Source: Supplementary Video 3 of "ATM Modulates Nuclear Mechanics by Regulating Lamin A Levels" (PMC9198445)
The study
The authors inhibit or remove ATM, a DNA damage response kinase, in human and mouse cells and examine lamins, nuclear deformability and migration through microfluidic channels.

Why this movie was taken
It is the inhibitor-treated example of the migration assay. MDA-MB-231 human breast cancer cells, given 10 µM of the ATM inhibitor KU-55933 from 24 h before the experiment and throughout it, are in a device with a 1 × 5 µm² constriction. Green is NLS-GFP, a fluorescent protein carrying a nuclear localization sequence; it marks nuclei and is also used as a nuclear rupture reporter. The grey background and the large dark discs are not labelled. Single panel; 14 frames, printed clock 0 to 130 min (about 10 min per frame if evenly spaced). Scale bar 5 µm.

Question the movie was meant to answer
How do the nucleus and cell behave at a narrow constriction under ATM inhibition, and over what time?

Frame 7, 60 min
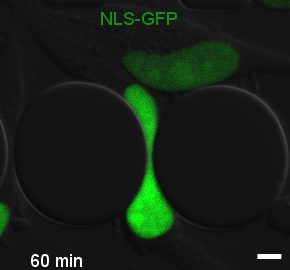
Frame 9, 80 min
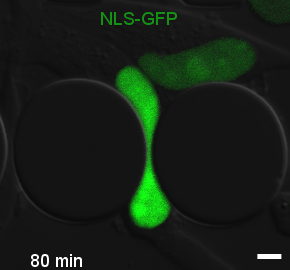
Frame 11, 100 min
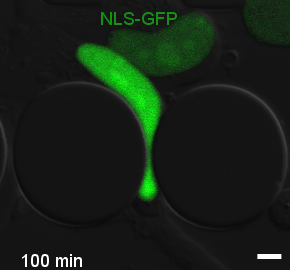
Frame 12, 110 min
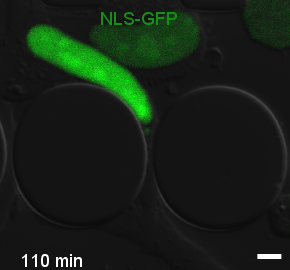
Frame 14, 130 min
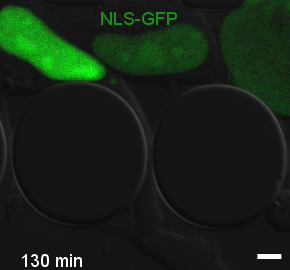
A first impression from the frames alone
A small NLS-GFP body appears at nuclear exit, falls behind, then catches up faster than the nucleus moves. Seen: no separate body is visible at 100 min. At 110 min a body about 1 µm across trails the rear tip. By eye it lags about 2 µm, then 4 to 5 µm, then 2 to 2.5 µm, so in the last interval it travels farther than the nuclear rear. Its signal persists for at least 20 min and no cytoplasmic haze appears. Known: confined nuclei can form blebs and fragments, often with rupture. Inference: the tail was pinched at the neck and resealed without a detectable leak, and the catching up suggests a retracting membrane or chromatin tether, or transport by the contracting cell rear. A pinch-off that leaves both parts holding reporter would be a way to lose nuclear material that the usual rupture readout misses.

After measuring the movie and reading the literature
Tiny green body trails a squeezed cell nucleus
As one cancer cell pulls its nucleus out of a one-micrometre gap, a faint green speck about 1.3 µm wide shows up behind it, drops back, then closes the distance again; it may be a small piece or bleb of nucleus, but the film cannot show what it is or when it formed.

A nucleus squeezed through a 1 µm gap can tear, bleb or lose pieces. The first reader saw a small green body appear behind the nucleus of this inhibitor-treated cell as it left the gap, fall back, then gain on it, and proposed a pinched-off, resealed and possibly tethered fragment.

The tests that would prove this (DNA and envelope labels, 3D stacks, faster frames) cannot be run on these files, and the one content test that could be run went against it. The body is wider than the neck from which it would have been pinched, yet its smoothed peak is 29-34, against at least 58 in the neck and about 228 in the tail. A sealed piece in focus should be brighter. It may be off focus, poor in reporter, partly emptied, or not nuclear.

The observation itself holds, for one body in one transit. The spot is 1.25-1.3 µm across and present in all three frames after exit. Its centre lies 1.7, 5.0 and 2.2 µm from the nuclear rear; it moves 3.9 then 9.1 µm while the rear moves 7.3 then 6.4 µm. In DIC it sits between the pillar and the rear edge of the transiting cell in all three frames, which places it, by inference, in that cell.

When it formed is open. Pasted on empty background in five earlier frames, the body is always recovered, and no real one is found; pasted over the nucleus it is recovered 16 times in 500. It could have been hidden. A vesicle is also open: in the DMSO movie, green bodies of 1-2 µm lie beside a dim nucleus with no transit seen. That movie shows no rear body at exit (0 of 1), but has a side body at the front after a visible leak.

The catching up does not need a tether. Net travel over 20 min is 12.9 µm for the body and 13.5 µm for the rear. A nuclear tail that stays drawn out and then rounds, in a cell whose rear follows on, is enough. Absence of haze is weak evidence, since the floor is clipped and the body holds only about 0.2% of the nuclear signal.

The paper does not describe the body; Fig 5B shows another inhibitor cell with an obvious leak, and rupture is counted only in fibroblasts. The nearest opened paper, PMC12583611, reports nuclear fragmentation in channels after rupture. What would be new, loss of a piece without leak, is not shown here.

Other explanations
1. Pre-existing micronucleus of this cell, uncovered at exit: about 25% (inside the 55%). For: over the nucleus the body is recovered only 16 of 500 times. Against: it is never seen free in frames where detection on empty background is 100 of 100; it must have been masked or out of section.
2. Non-nuclear green vesicle, lysosome, engulfed debris or NLS-GFP aggregate: about 33%. For: low brightness; in Video 2 green bodies of 1-2 µm sit beside a dim nucleus in cells not seen transiting, so similar bodies occur without an observed pinch-off (their own origin is unknown). Against: first appears at exit, right behind the tip.
3. Piece of the dim neighbouring cell: about 8%. For: its maximum (43) is near that nucleus's mean (about 40), and it is beside it at 130 min. Against: inside the gap behind the bright nucleus and inside the DIC rear edge at 110-120 min.
4. Out-of-plane tip or attached bleb of the same nucleus: about 4%. For: low brightness. Against: 4.3 µm gap at 120 min.
5. Noise, compression or repeated frame: rejected.
6. For the motion, tether recoil against carriage by the cell rear: three time points cannot separate them; carriage is simpler.

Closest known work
Nearest: PMC12583611 (opened): HT1080 cells in 3 µm channels show nuclear fragmentation on H2B imaging after envelope rupture, raised by formin loss. Same: nuclear pieces during confined migration. Differs: follows a detected rupture, DNA marker, formins. Left as new if real: a small body at exit with no leak seen; here that is one unproven event.
PMC12933115 (opened): NLS-filled blebs enclosed by outer-membrane/ER membrane on confined cancer nuclei, some with little or no DNA. Same: reporter-holding bleb before any leak. Differs: static confinement, blebs attached and then bursting.
PMC3206950 (opened): interphase micronuclei bud from the nucleus and stay joined by a thin chromatin stalk; nearest to the tether idea. Differs: cytoplasmic blebbing in suspended cells, no constriction.
PMC7518249 (opened): ATR loss gives nuclear collapse in constrictions, micronuclei and ruptures; no pinch-off at exit in the passages read.
PMC5896979 (opened): automated NLS-GFP rupture analysis; no match for fragment, bleb or debris.
PMC7577492 (opened): model of nuclear necking and kinks at pore entry, proposed to precede blebs.
PMC12867410 (opened): review; only reference-list matches.
PMC4833568 (Denais 2016, parent rupture study), PMC9902167, PMC5262636: attempted, not in the open collection; from memory Denais describes blebs and fragments, a lead only.

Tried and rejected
Went against the reading: the body is dimmer than the narrower neck and far dimmer than the tail; a masked earlier body is almost undetectable (16 of 500); no rear body in Video 2 (0 of 1); net travel of body and rear nearly equal, so no tether is needed.
Rejected: compression or noise spot (three frames, same peak); stage drift as the cause of the catch-up (at most 0.3 µm); an earlier free body in the section (100 of 100 recovery on empty background, none found); the frame-10 bump.
Weak: 'no haze' as evidence against leak. Haze is plain in the Video 2 cell (faint pixels rise from under 2,000 to over 6,000 in a check, but that count is not specific to haze, since it also rises late with other nuclei), so a large leak would show if display scaling is similar; one the size of the body (0.2%) would not.
Not testable: drug specificity (one cell per arm).
First edge script failed on syntax and was rerun; its outliers in frames 11-14 are the overlapping label and neighbour, in frame 4 the entering tip.

